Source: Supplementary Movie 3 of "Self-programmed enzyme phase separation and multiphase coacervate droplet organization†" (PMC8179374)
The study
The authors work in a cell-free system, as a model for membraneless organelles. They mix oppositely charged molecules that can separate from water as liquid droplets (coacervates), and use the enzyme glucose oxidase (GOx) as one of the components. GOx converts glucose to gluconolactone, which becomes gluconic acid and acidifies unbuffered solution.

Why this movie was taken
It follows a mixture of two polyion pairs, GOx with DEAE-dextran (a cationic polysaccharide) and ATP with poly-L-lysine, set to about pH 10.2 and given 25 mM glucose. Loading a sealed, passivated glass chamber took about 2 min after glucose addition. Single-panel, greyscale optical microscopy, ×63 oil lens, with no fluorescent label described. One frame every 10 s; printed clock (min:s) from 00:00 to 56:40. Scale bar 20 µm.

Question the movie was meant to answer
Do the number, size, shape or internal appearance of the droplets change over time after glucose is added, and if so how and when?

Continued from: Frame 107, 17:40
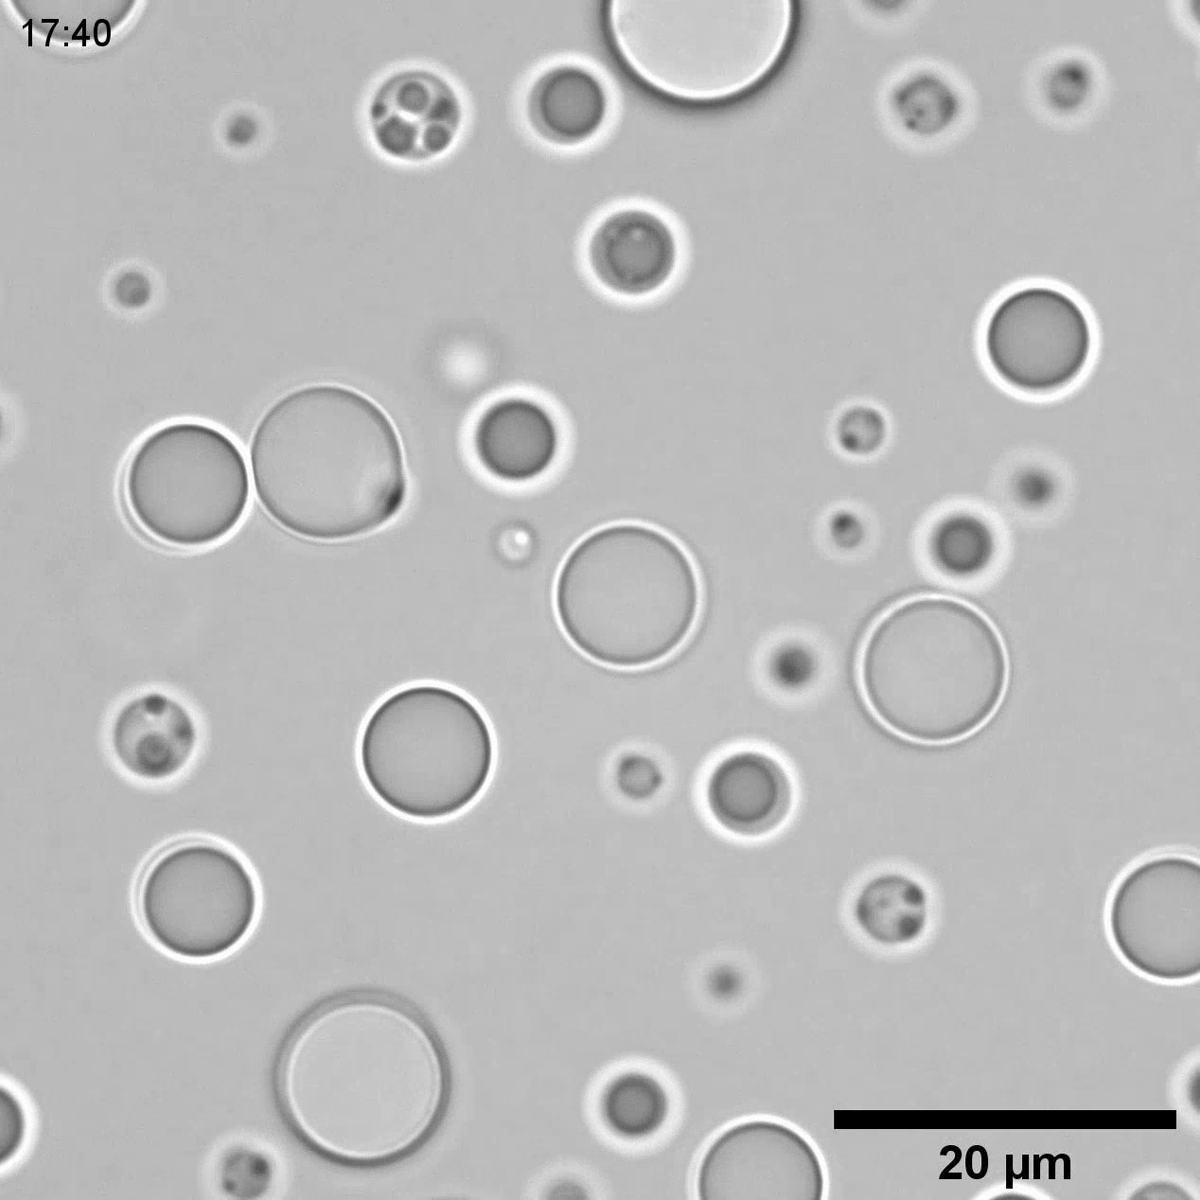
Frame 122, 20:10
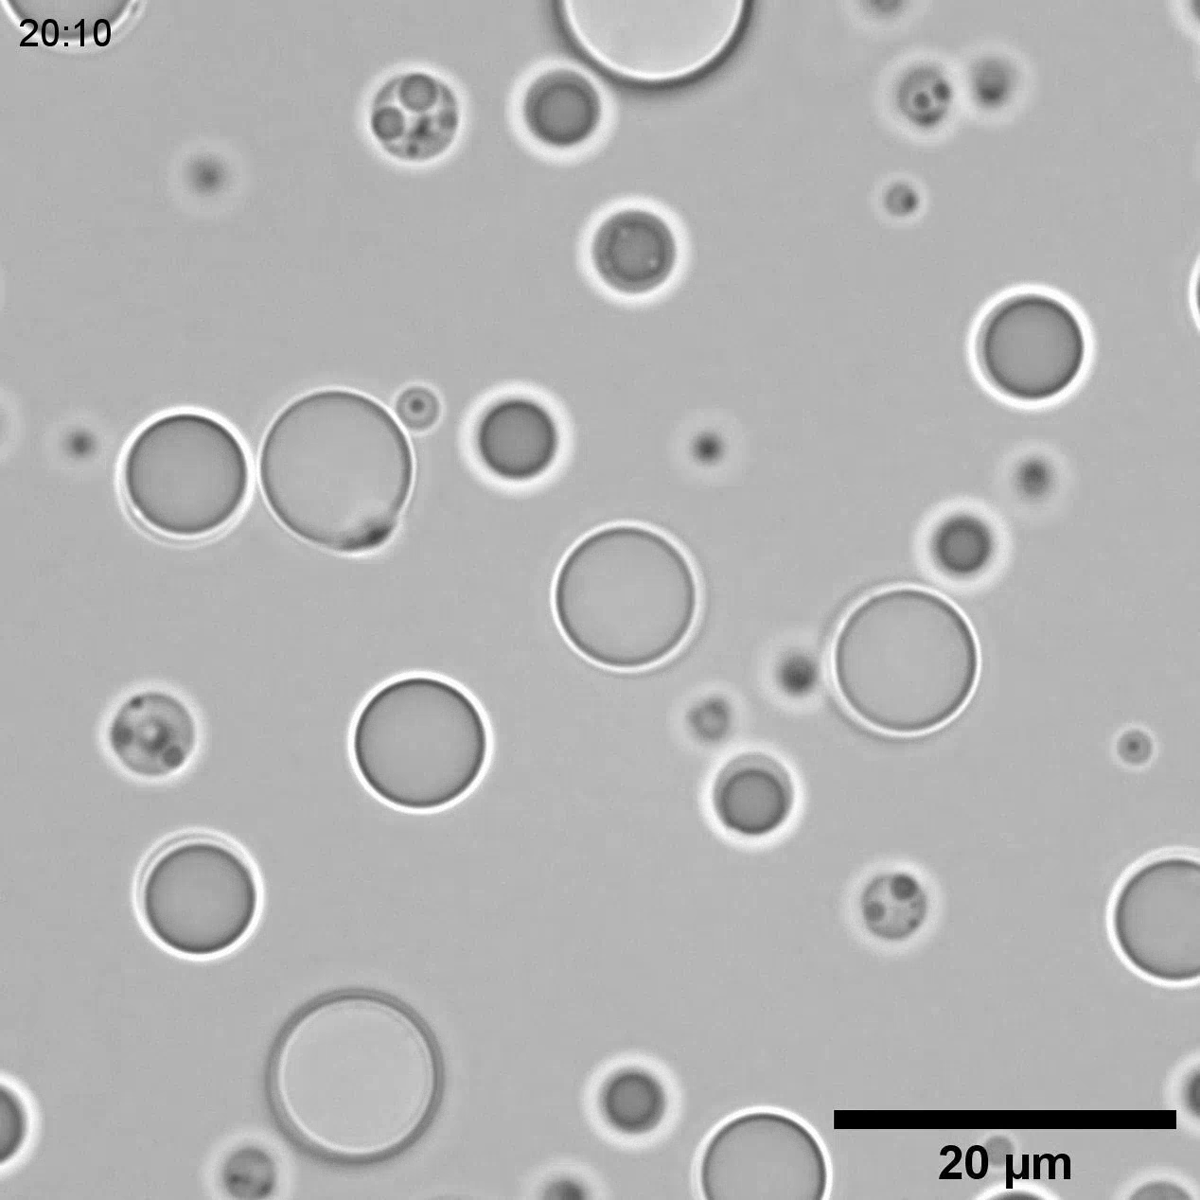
The system has slowed into rearranging its two liquids, with no clear fusion between large, dense droplets over these 2.5 min. Their diameters stay steady, about 8.2 µm for the central one, so neither net condensation nor acid-driven dissolution is detectable. The touching left pair remains unmerged; fewer encounters and slow film drainage could both contribute.

The pale phase still collects small droplets. A small compartmented droplet touching the large left droplet at 18:20 has disappeared at 18:30, and that droplet's rim body has become a longer lens with two dark parts, later less distinct. Capture is the simplest reading. This favours the rim body being pale phase holding dark inclusions, rather than debris.

In the off-centre core–shell droplet below centre, the shell's thick side turns from lower right to top without an evident size change, so the core moves in a fluid shell. The left compartmented droplet keeps several inclusions, which come and go from view as it rotates and focus changes, so no internal fusion can be claimed.

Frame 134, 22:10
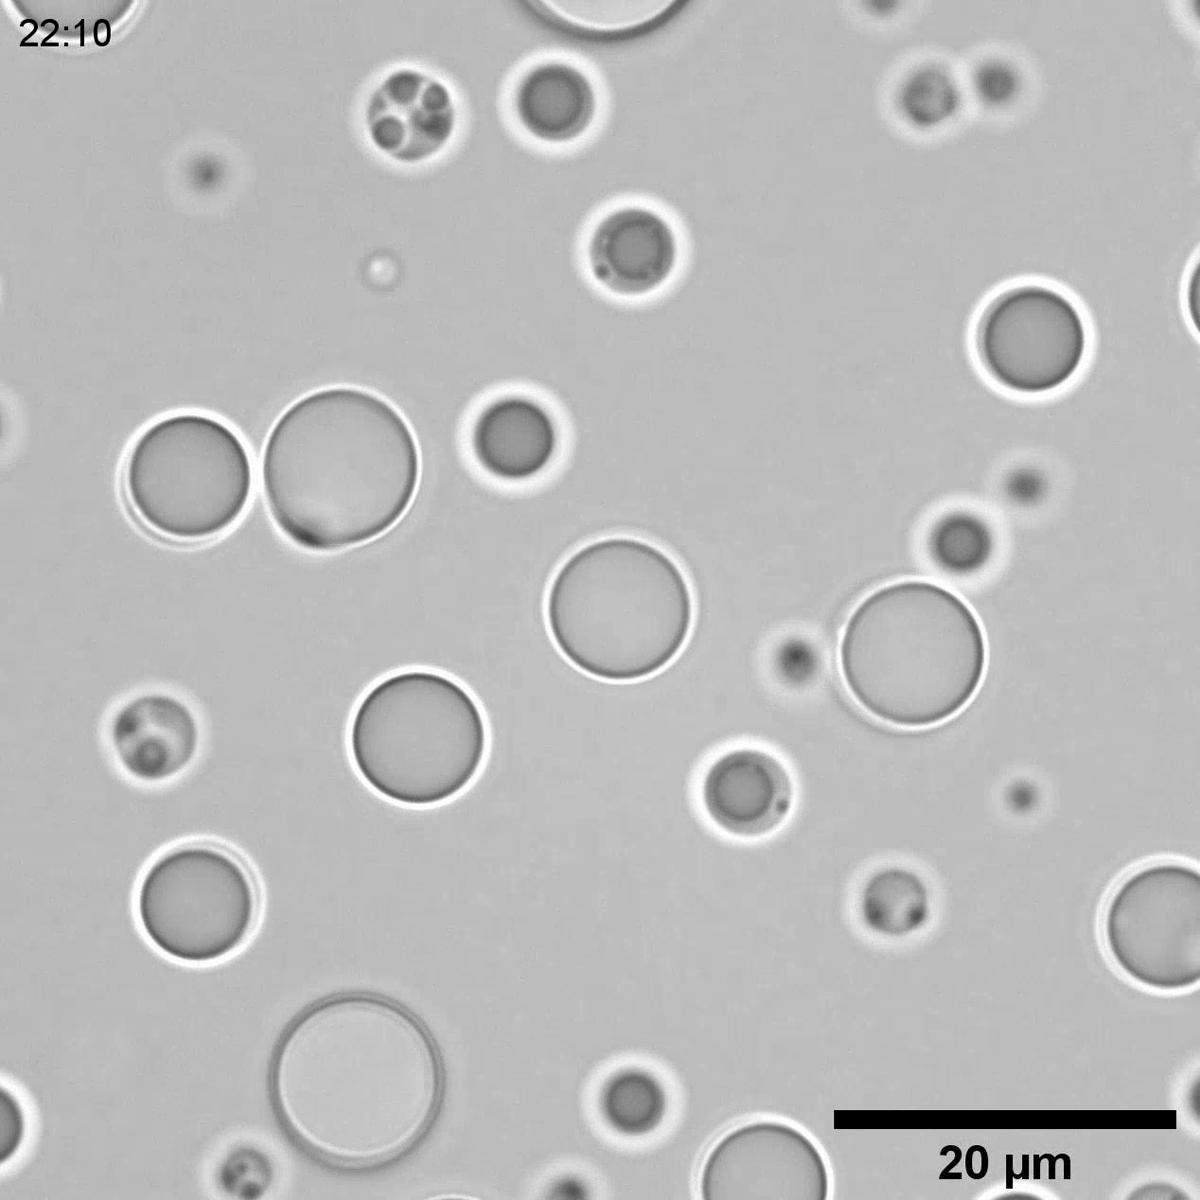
The pale phase is now feeding the core–shell droplets by capture. Just below centre, a compartmented droplet about 2.5 µm wide approaches the off-centre core–shell droplet. By 21:10 it has gone, and the shell holds small dark bodies that were not there before. The simplest reading is that its pale matrix fused with the shell and released its dark inclusions inside, and the slight widening of the whole droplet roughly fits the added volume.

At least one inclusion still sits beside the core at 22:10, having moved around the shell. Merging of matrices is therefore quick, while dense bodies inside take longer to join, probably because a film of pale liquid must drain between them. A second core–shell droplet, above centre, also shows a mobile inclusion.

The small droplet touching the large left one vanishes by 20:50, but capture and drift are both possible. The large dense droplets keep their sizes and the touching left pair remains unmerged, so neither dissolution nor renewed condensation is evident.

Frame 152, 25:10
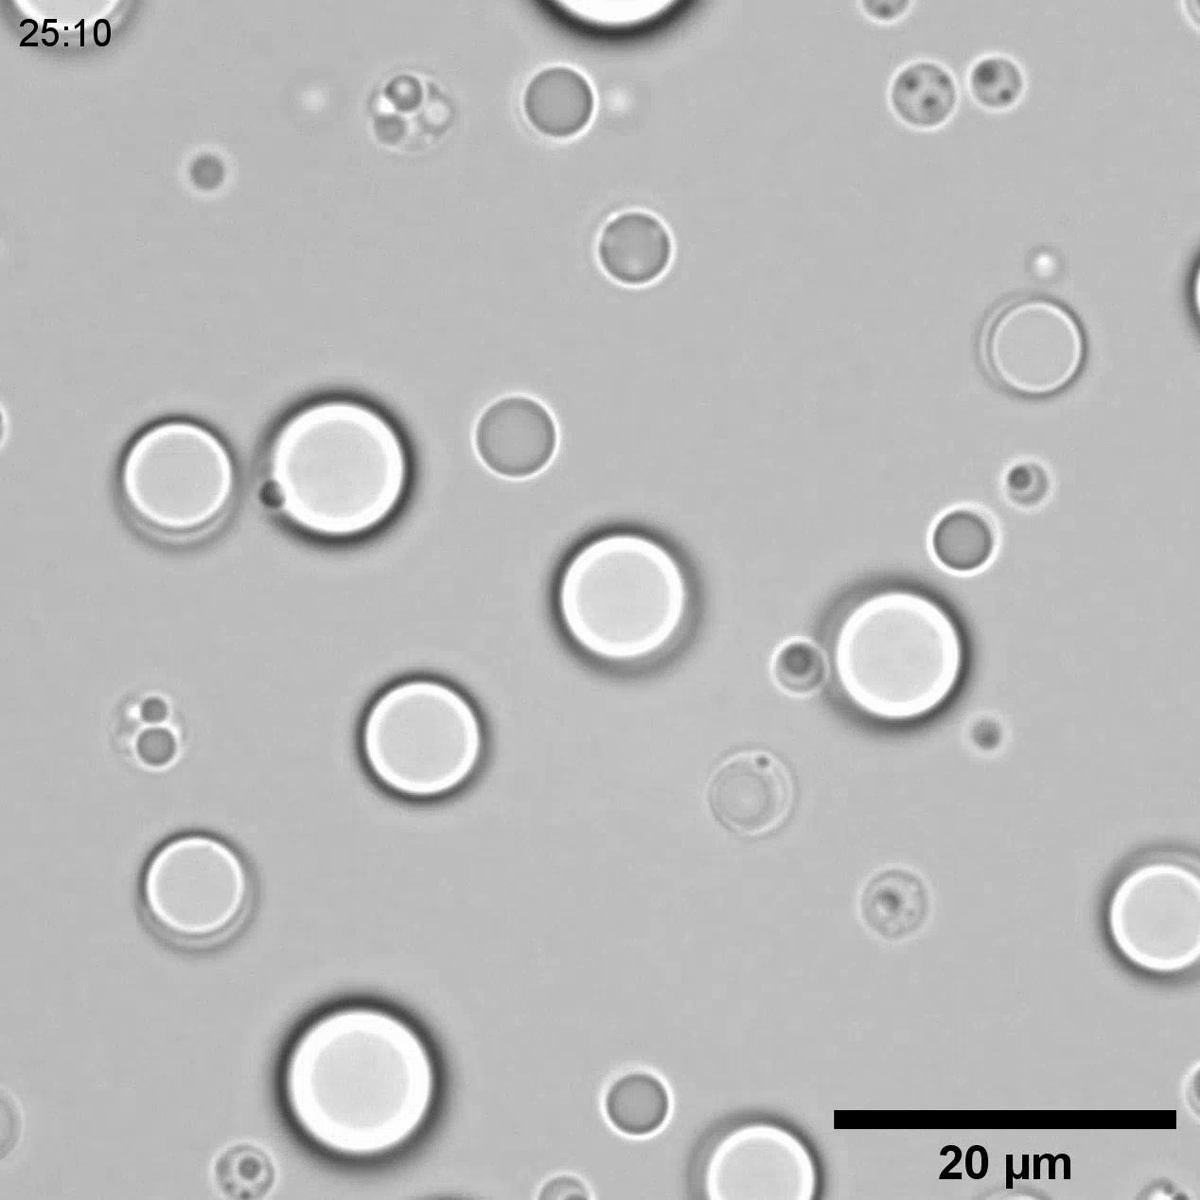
The two-liquid architecture is holding, with slow internal motion but no clear fusion between large droplets. The abrupt switch to bright interiors by 25:10 affects droplets according to their height and fits a focus shift, so it is not dissolution, a density change or a pH transition.

The new plane shows that some small bodies that looked like simple dark droplets are compartmented, including the right-hand member of the pair at upper right, whose partner had already shown inclusions, and the one beside the large right-hand droplet. The pale phase is therefore more widespread than I could tell before, though these compartments need not be new.

In the core–shell droplet that captured a neighbour by 21:10, a small inclusion still circulates, moving from lower right to the top without joining the core. Four minutes unmerged supports slow film drainage between dense bodies. The large left droplet's rim body slides from its underside toward its neighbour, then resolves as a rounded dark body, probably a dense inclusion held in a pale lens.

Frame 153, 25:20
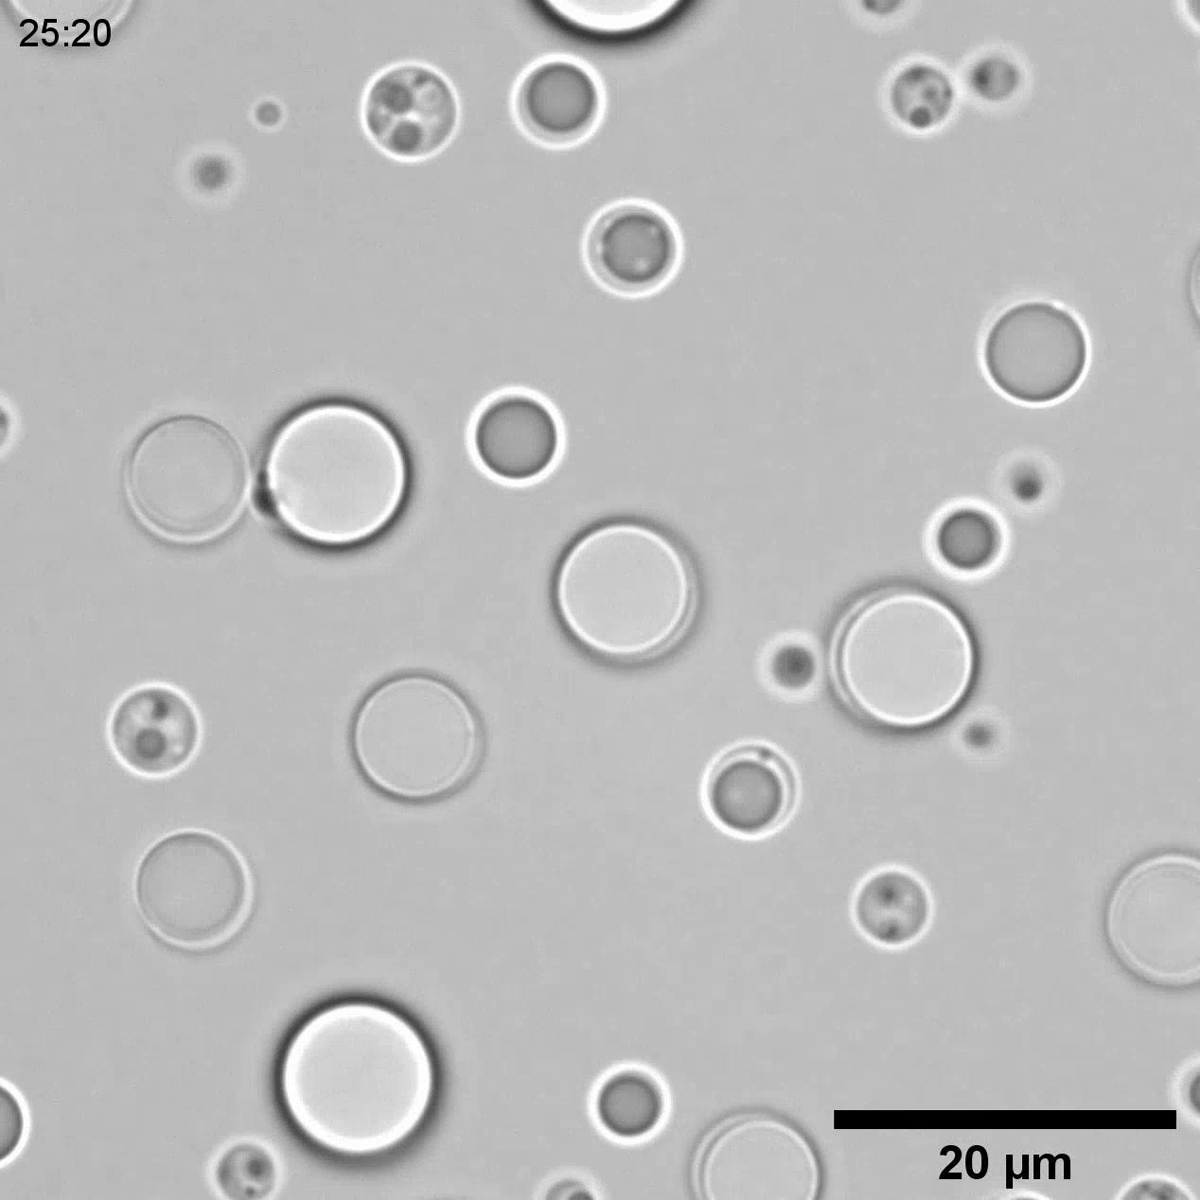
The two-liquid system shows no resolved fusion or dissolution in these 10 s. Another focus shift reverses much of the bright-interior look, and different droplets change by different amounts according to height, so this is not a sudden pH response.

The new plane shows more of the same architecture: pale crescents hug the large right-hand and central dense droplets, so wetting by the pale phase extends to some of the largest droplets. The left and upper compartmented droplets again show complete outlines, about 5 and 5.5 µm wide, close to their earlier sizes, so their matrices had not dissolved when they looked faint at 25:10.

In the core–shell droplet below centre, the small inclusion is still at the top, separate from the core. The large left pair also remains unmerged. The rim body between them now looks like a stretched wedge, so the rounded shape I read at 25:10 depends partly on focus and is weaker evidence for a distinct inclusion.

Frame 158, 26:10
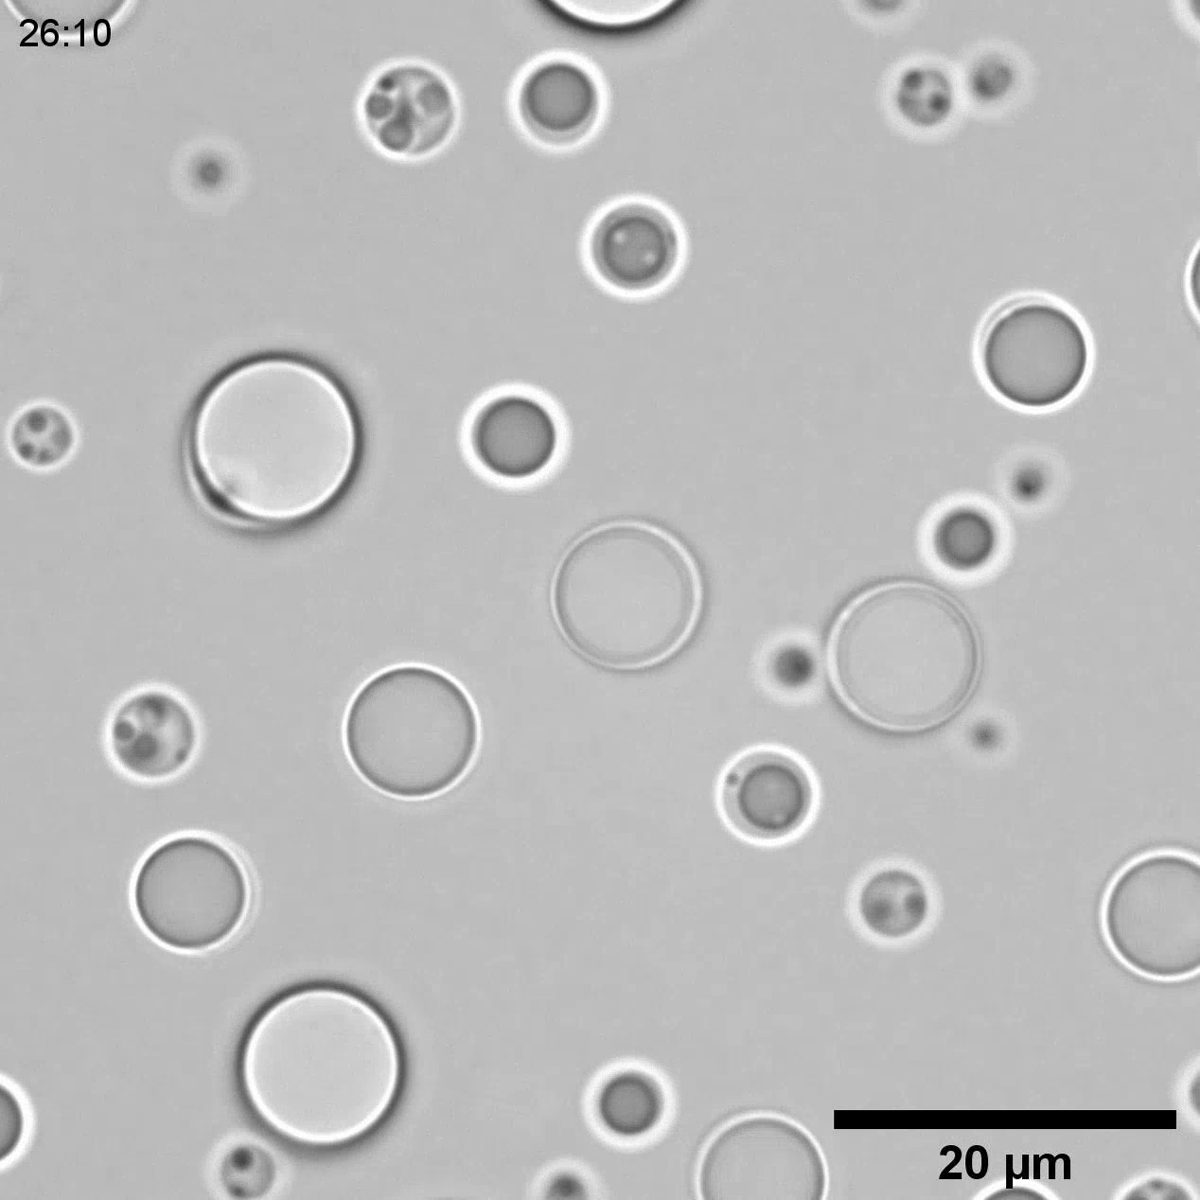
The older dense phase is still liquid and still coarsening. The large left pair, about 7 and 8.3 µm wide, had been close to or in contact for about 15 min, since roughly 10:30, then merged within 10 s, by 25:30. The new sphere is about 9.7 µm wide, matching the pair's combined volume, so no extra condensation is needed. Slow approach followed by quick rounding points to film drainage or a height difference as the delay, rather than stiffness of the droplets.

The rim body lay between the two just before they fused, so its pale phase may have bridged the gap, though timing alone cannot prove it. It survives as a dark-centred body at the lower left of the new droplet, spreading into a crescent by 26:10. This again fits a liquid that wets dense droplets without mixing into them.

In the core–shell droplet below centre, the inclusion moves from the top to the upper left, still unmerged. A compartmented droplet drifts in at far left, so it is not new condensation. The changing interior brightness of the large droplets again fits focus drift.

